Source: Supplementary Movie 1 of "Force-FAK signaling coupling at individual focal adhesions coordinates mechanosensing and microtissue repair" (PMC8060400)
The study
The authors ask how adhesive force relates to FAK signalling in cultured fibroblasts. One assay uses 3D microtissues: fibroblasts in a collagen gel compact it into a dense tissue anchored to flexible cantilever posts. About 24 h after seeding, a full-thickness cut (the wound) is made in the centre with a dissecting knife.

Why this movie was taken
It shows a microtissue of FAK-null mouse embryonic fibroblasts re-expressing wild-type GFP-FAK, after wounding. Companion movies show cells with a talin-binding mutant of FAK (E1015A) and cells without FAK. Single panel, fluorescence shown in green; the paper does not say what the green is in the movie, but it is probably GFP-FAK. The methods describe imaging every 30 min for 24 h after wounding (10x objective, live-cell incubator); the movie has 25 frames, so its frame interval is uncertain. No clock or scale bar is visible in the two frames checked.

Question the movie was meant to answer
How do the wound area and the shape of the microtissue behave over time after the cut when the cells carry wild-type FAK?

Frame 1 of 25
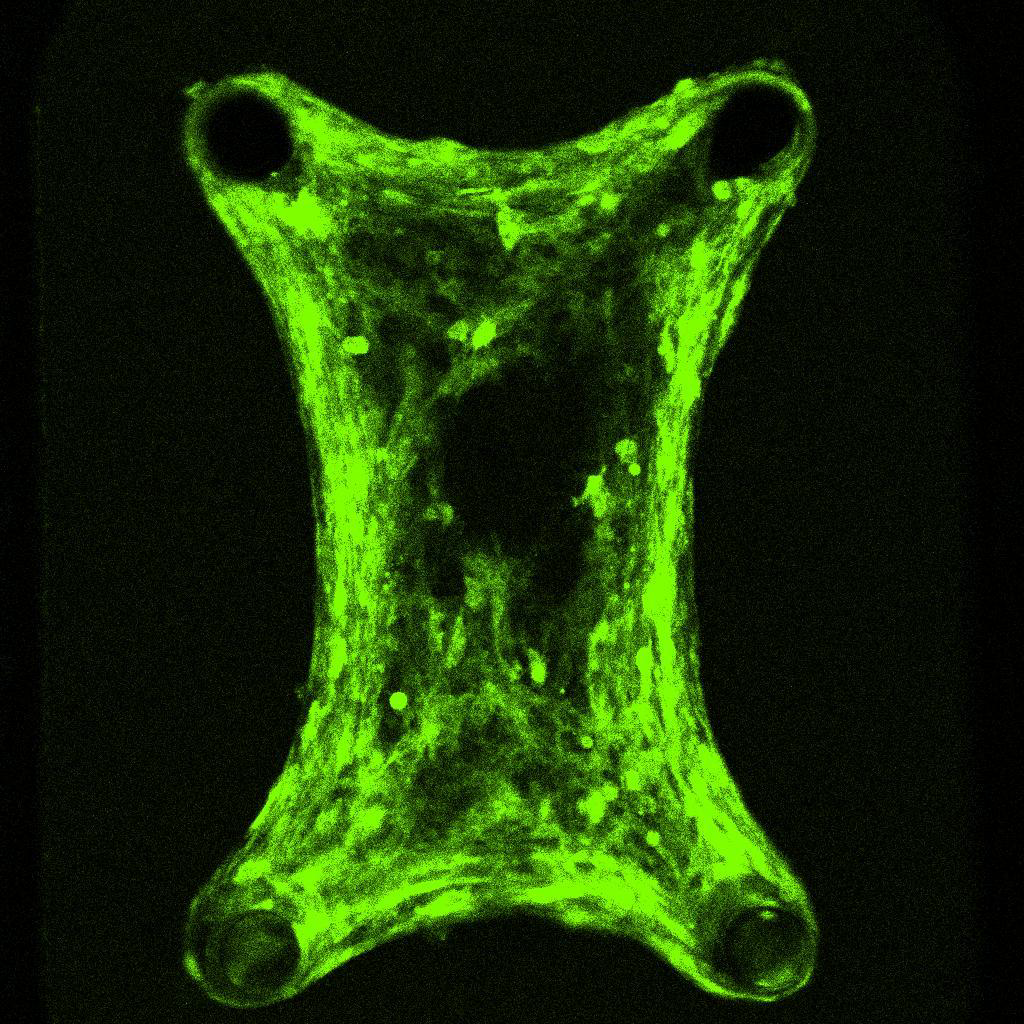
Fibroblasts have pulled a collagen gel into a sheet slung between four flexible posts, and the tissue is under tension that they generate themselves. Actomyosin contracts inside each cell, integrins pass the pull to collagen through talin-containing focal adhesions, and the posts resist. The balance shows in the shape: all four free edges bow inward, and the brightest, most elongated cells lie in bands parallel to those edges, as expected where stress runs along a boundary. These are FAK-null cells given back wild-type GFP-FAK, but the signal may not be that protein: the companion tissue of FAK-null cells shines just as brightly. It is safest read as a marker of where cells are, not of adhesions or FAK activity.

The knife cut has left an irregular, nearly cell-free gap in the middle of the tissue, bordered by sparse, dim cells and ragged strands, while the side bands remain continuous and still carry load between the posts. A branched cell sits at one margin of the gap; rounded cells nearby may be damaged or detached. There is no organised ring of cells around the wound yet.

The experiment asks whether cells with working FAK can rebuild tension and matrix around the hole and close it, and whether the tissue keeps its shape meanwhile. Contraction could either draw the margin inward or pull the wound wider.

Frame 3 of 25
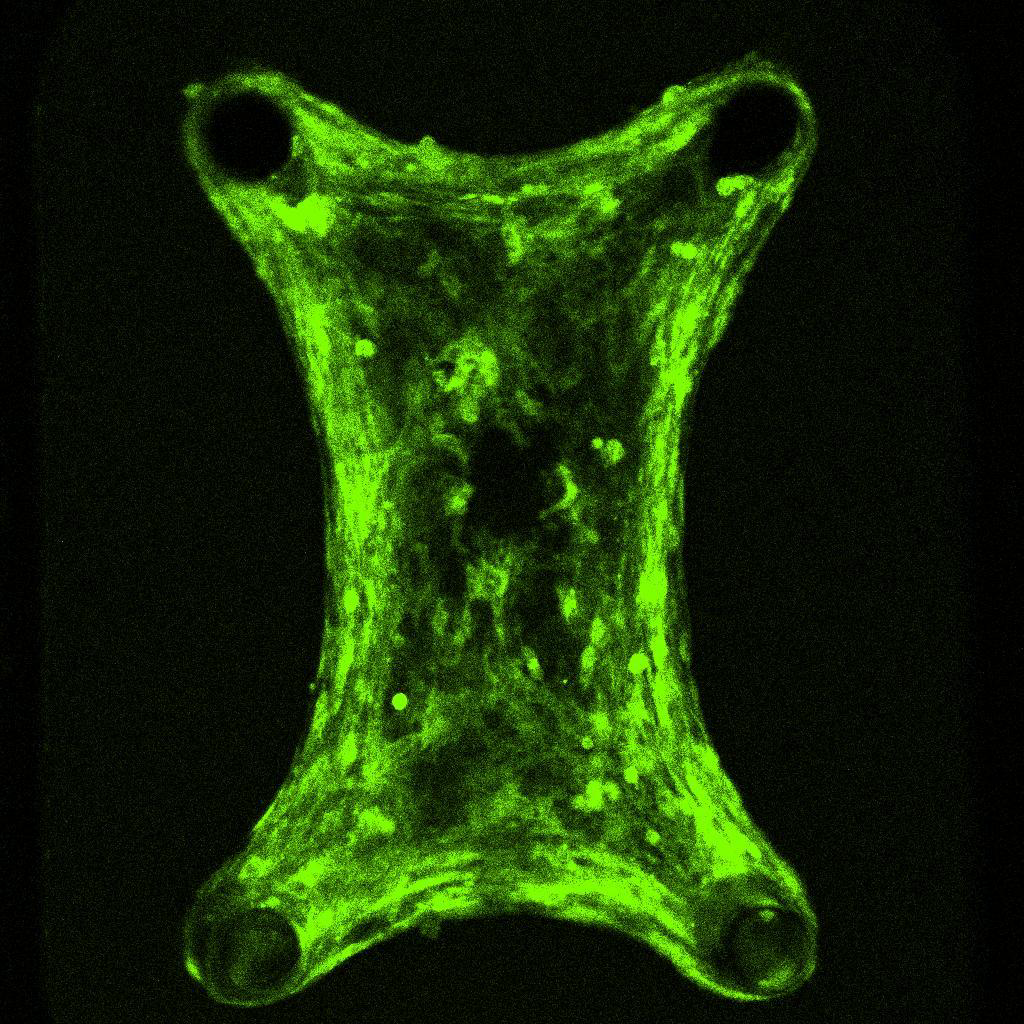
The tissue is already closing the wound, and its waist narrows at the same time. The gap shrinks to roughly half its original area or less across both frame steps, mainly from its sides and the end where the bright cell cluster sits; the opposite margin barely shifts. Both side bands move inward, taking about 5% off the waist, while the posts show no clear displacement. Healing therefore probably combines contraction of the surrounding sheet, which drags cells and collagen together, with active crawling by margin cells; in similar 3T3 microtissues the early fall in gap area is mainly contraction of the collagen hole (PMC4799373). The branched cell supports both: it moves inward farther than the nearby rounded cells and outer edge do, first extending two arms toward the gap, then bending into a crescent that cups it.

Other margin cells now form short arcs, perhaps the start of a tensioned rim, though no continuous ring exists. Working FAK would be expected to aid adhesion turnover and traction here, but this movie alone cannot show that FAK drives closure. The overall dimming may be bleaching or focus rather than loss of cells.

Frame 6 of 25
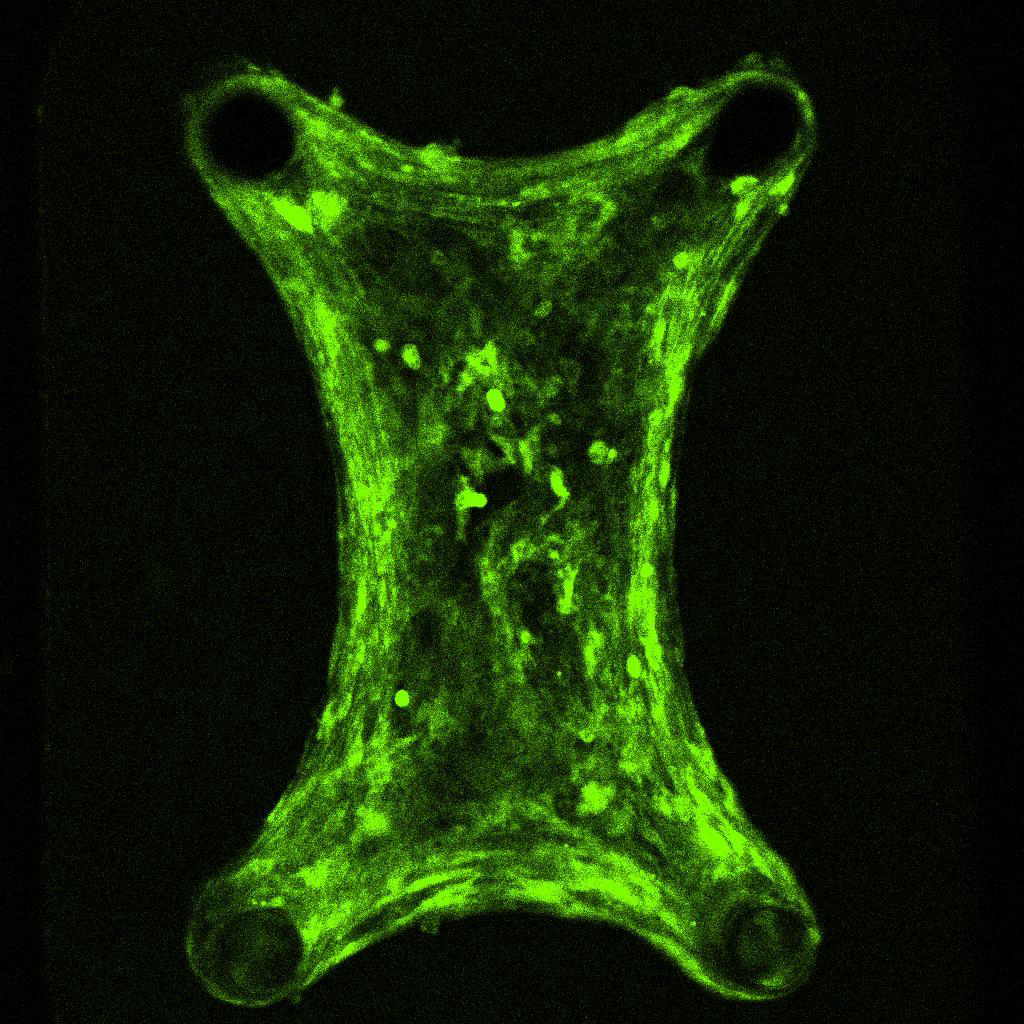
Margin cells are now bridging the wound, while the sheet keeps contracting around it. More than half of the central void still open fills with dim signal at the first step. What is left narrows to a curved slit beside a new oblique strand, then to a small pocket, so closure is fast but uneven. The cells flanking the gap approach each other only slightly. Sideways narrowing of the tissue therefore cannot account for most of the closure; cells probably extend along or between collagen fibres from both ends of the wound, though local contraction of the collagen at the margin, which carries no label here, could contribute.

Toward the far end, strands arch over a second sparse pocket that has not closed, so the damage is being split into smaller openings rather than pulled shut by one continuous ring. The side bands bow further inward, narrowing the waist by about 6%, yet the posts barely move, which favours local compaction over large-scale collapse. The cell facing the branched cell across the gap contracts from a spindle and pushes a round lobe into the slit. One rounded cell lateral to the bright cluster elongates and becomes two bodies, possibly by division, though two overlapping cells separating would look similar.

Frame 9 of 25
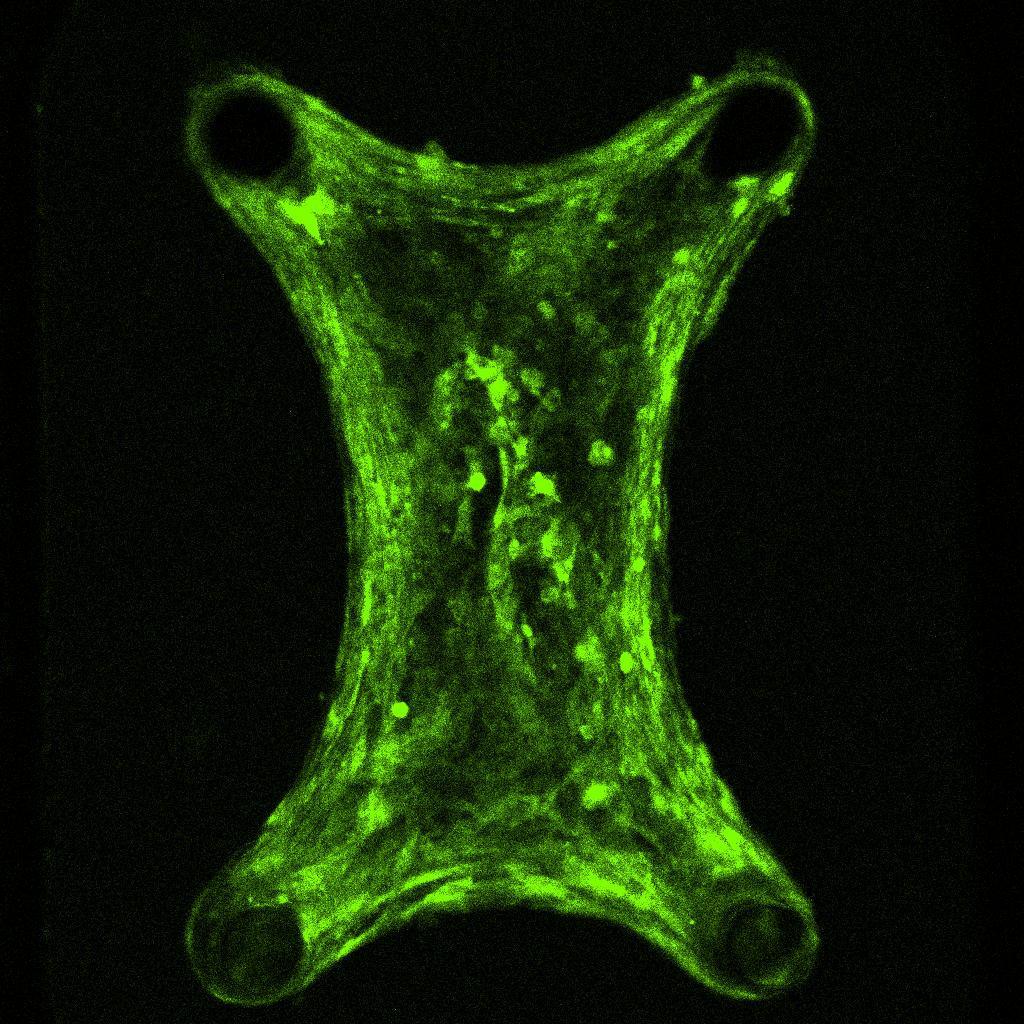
Closure has slowed into consolidation: cells are linking into a longitudinal bridge through the wound, leaving a narrow slit beside it. Cells from the bright cluster and the arch at the wound's opposite end first approach each other, then join, and by the last step a thin strand, slightly bowed around the slit, spans between them. Its slender form and alignment with the side bands suggest it carries tension along the tissue's long axis, though force is not measured.

Migration clearly contributes. Two rounded cells lateral to the cluster move toward it, farther than the nearby band shifts; signal there then spreads into an arc joining the cluster, so at least some rounded cells are probably viable and re-adhering. The cell across the slit instead rounds up and barely advances, leaving that margin unsealed.

The second pocket shrinks as cells crowd in from its side. The waist narrows by another 6% or so, as fast as in the previous interval, and the posts hold, so the whole sheet keeps compacting even though the gap now has little left to lose.

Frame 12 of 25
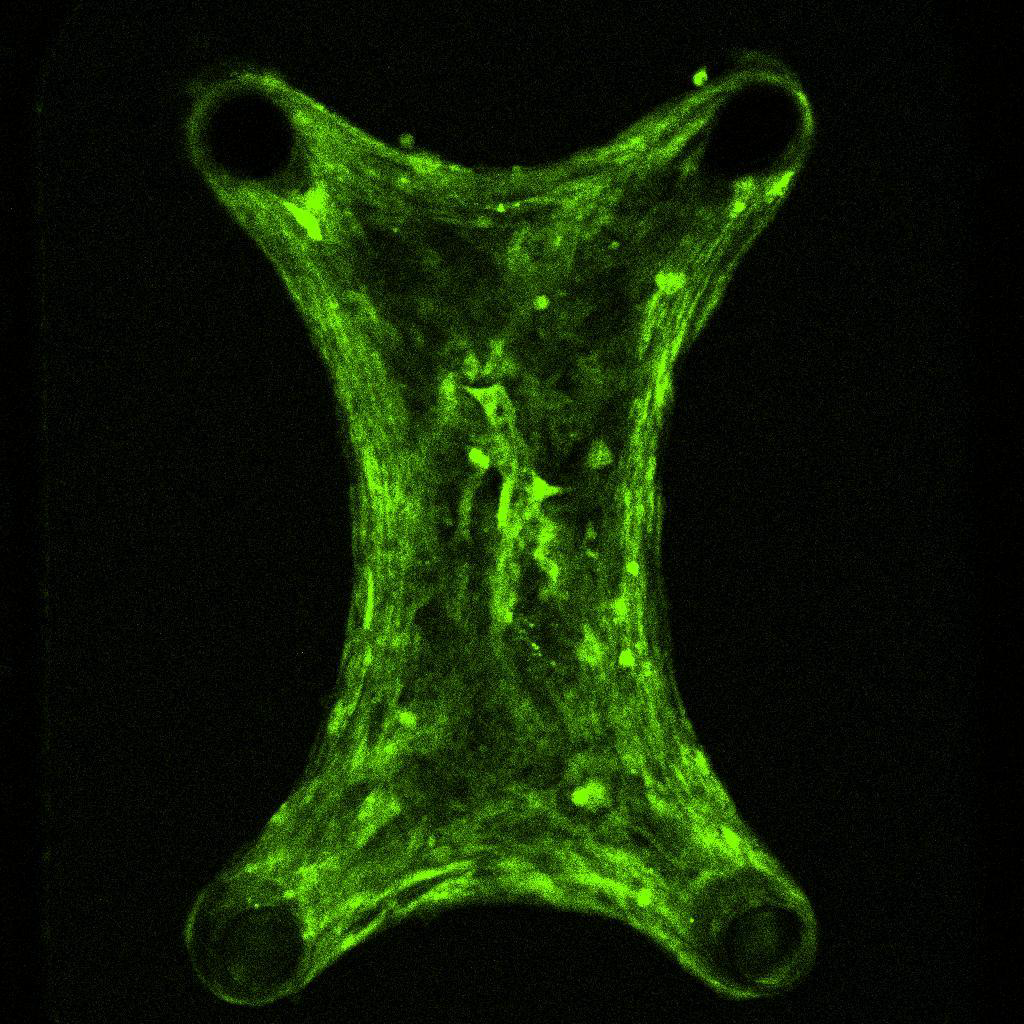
The tissue is now thickening its repair while it closes about half or more of the little open area that remained. The cluster and the thin strand below it merge into a thicker, continuous column along the wound, probably as cells spread, adhere and compact around the first bridge; whether the column is also stronger is not measured.

Cells here also take on shapes expected under tension. The cluster's end resolves into a triangular cell with a sharp, concave edge, and a compact cell beside the column becomes pointed, with a process reaching toward the side band. A small cleft opens behind the triangular cell and persists, so local pulling may separate weak contacts even as the main gap seals. The rounded cell across the original slit elongates and edges toward the column, but the slit remains.

Repair is not uniform: a small cell near the column's far tip gives way to scattered specks, possibly cell death. The waist narrows by only about 3% and the posts hold, so compaction continues more slowly, without collapse.

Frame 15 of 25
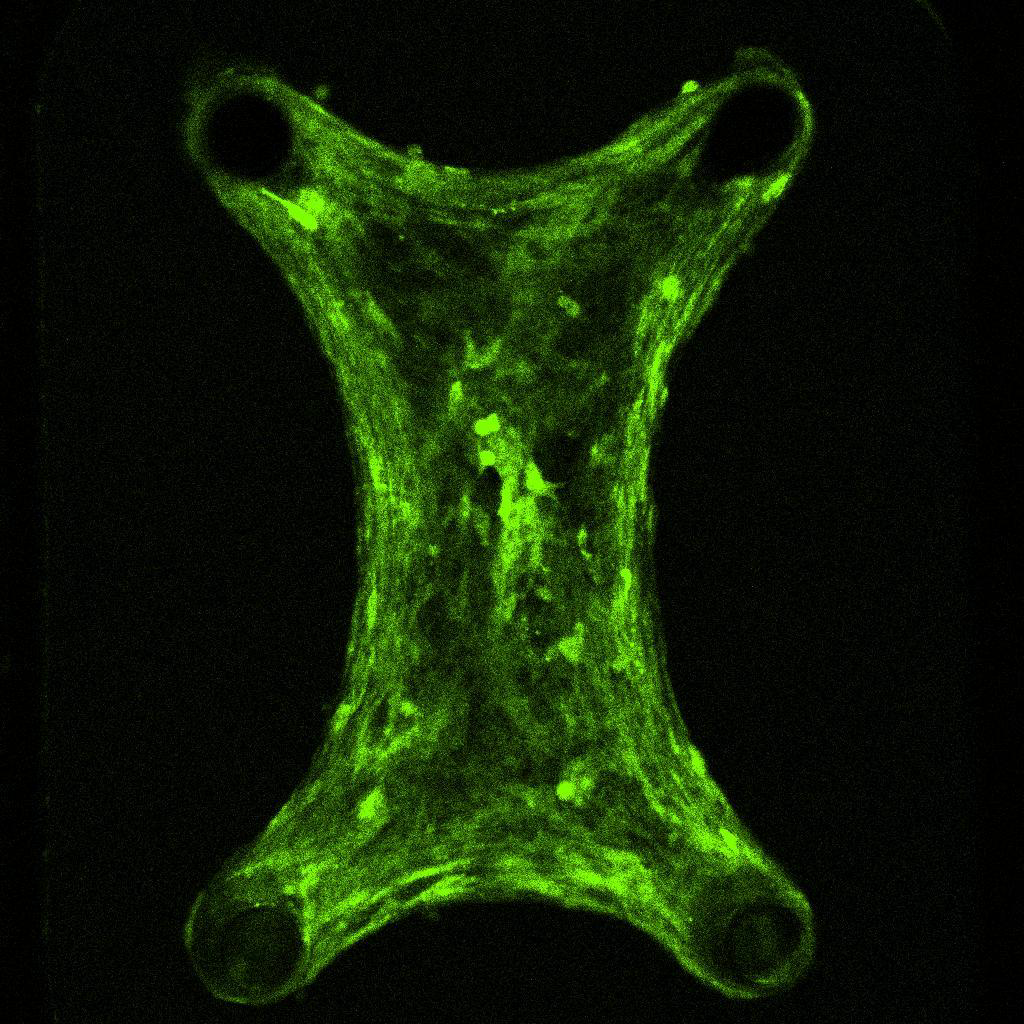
The repair tissue is condensing while its cells continue to turn over. The column and the side arm below the pointed cell merge into one broader mass, probably as cells spread between them and pull the collagen together. The triangular cell at the column's end abruptly rounds up at the first step, stays round, then becomes a tight doublet. This is most likely mitosis, since adherent fibroblasts release many adhesions to divide, though detachment or an overlapping neighbour could look similar. As that cell rounds, the sharp edge and cleft beside it disappear, fitting a local loss of pull.

Recruitment continues at the far end: a cell near the side band moves inward and extends a point toward the damaged patch. Sealing is still incomplete. A small pocket persists between the column and the compact cell, and a dark gap remains beside the pointed cell, whose lateral neighbour fades from view. The waist narrows by roughly another 4% while the posts hold, so compaction remains gradual.

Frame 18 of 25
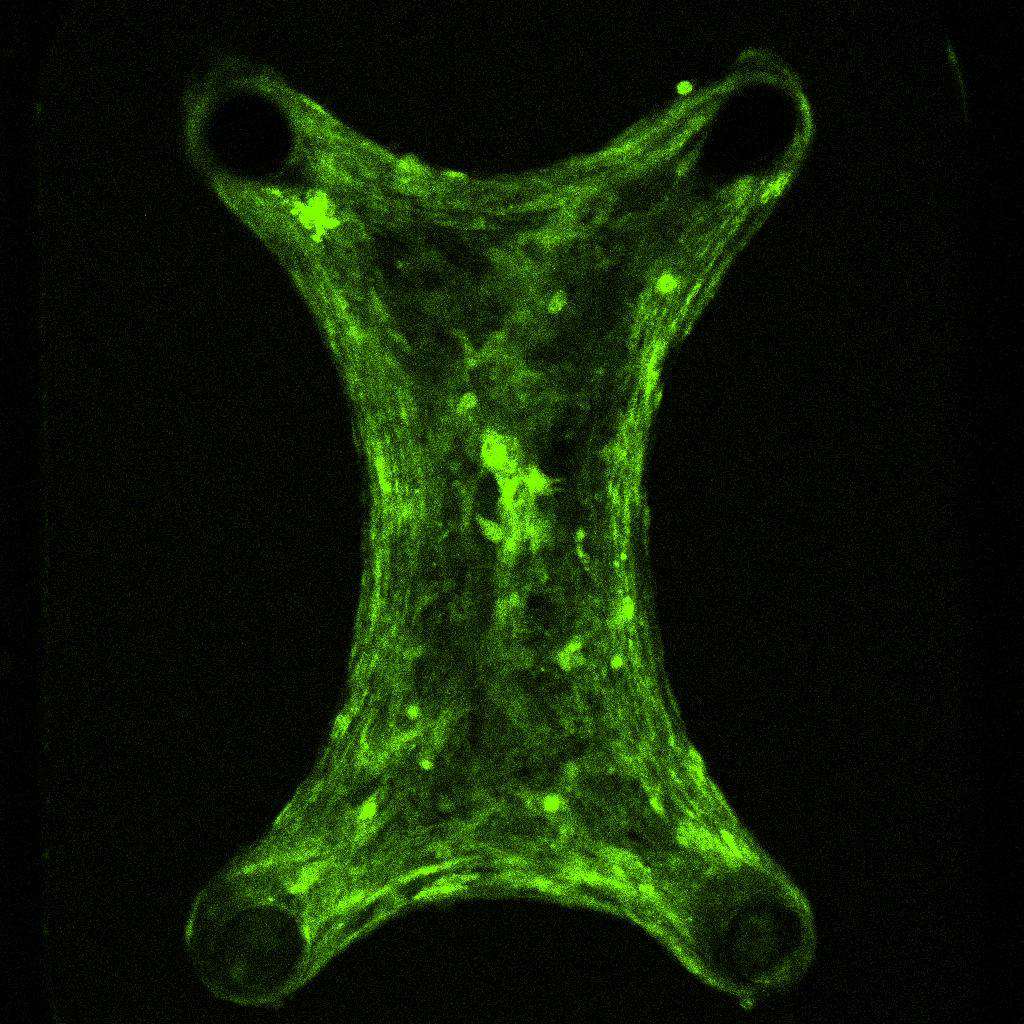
The repair is now gathering toward its bright end while the sheet goes on compacting. At the first step the doublet at the column's head resolves into two bodies, one round and one tapered, packed against the neighbouring round cell; this fits division, though two clumped cells would look much the same. All three then blend into one broad, bulging mass joined to the column, suggesting renewed adhesion to it, so two spread daughters cannot be followed.

Lateral to the column, a cell stretches an oblique arm onto it, then shortens into a stout body at its flank. This looks like extend, attach and pull, and partly encloses the persistent pocket. The column's far part meanwhile thins and dims, so cells there have probably drawn back, spread thinner or left focus.

The dark gap beside the pointed cell remains unsealed. Several small, round bodies stand out in the far half, perhaps dividing or dying cells. The waist narrows by nearly 4%, about as in the previous interval, with little movement of the posts, so the tissue keeps its four-cornered form as it compacts.

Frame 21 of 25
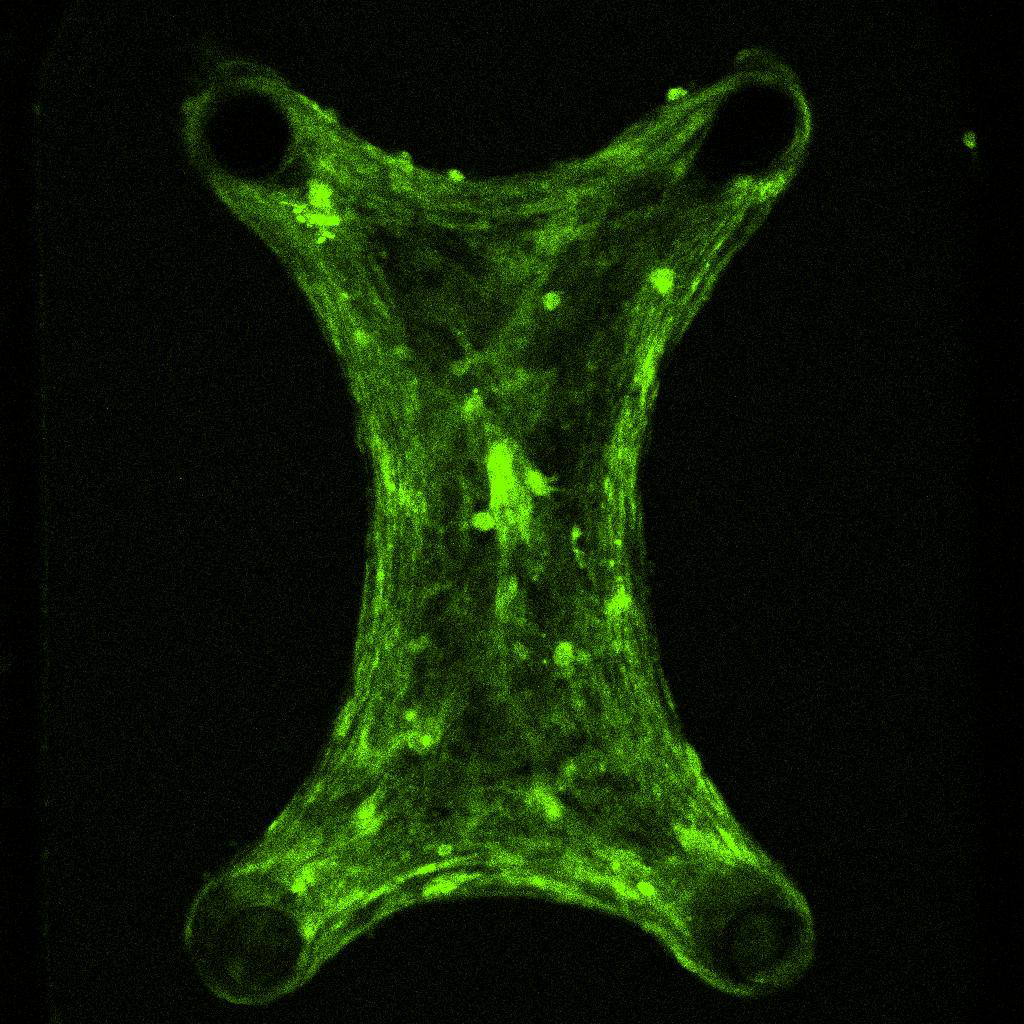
The repair mass is compacting, and the last pocket at its flank closes while cells around it keep changing their grip. The bulging head of the column draws into a smoother, narrower body in line with the long axis. The pocket between it and the flank cell is lost as the two pack together, probably through contraction and tighter cell packing. The flank cell then shortens and ends as a round body protruding from the column, so it has probably let go of some adhesions, either to divide or to reposition. The gap beside the pointed cell stays unsealed.

In the far half, one round cell stretches into a spindle, so it was probably viable and re-adhering rather than dying. Another, irregular cell nearer the column rounds up instead. Farther along the column, a dim cell becomes more distinctly elongated, perhaps preserving part of the thin bridge. The waist narrows by nearly 4% again with little movement of the posts, so steady compaction continues alongside the local rearrangement, without collapse of the tissue.

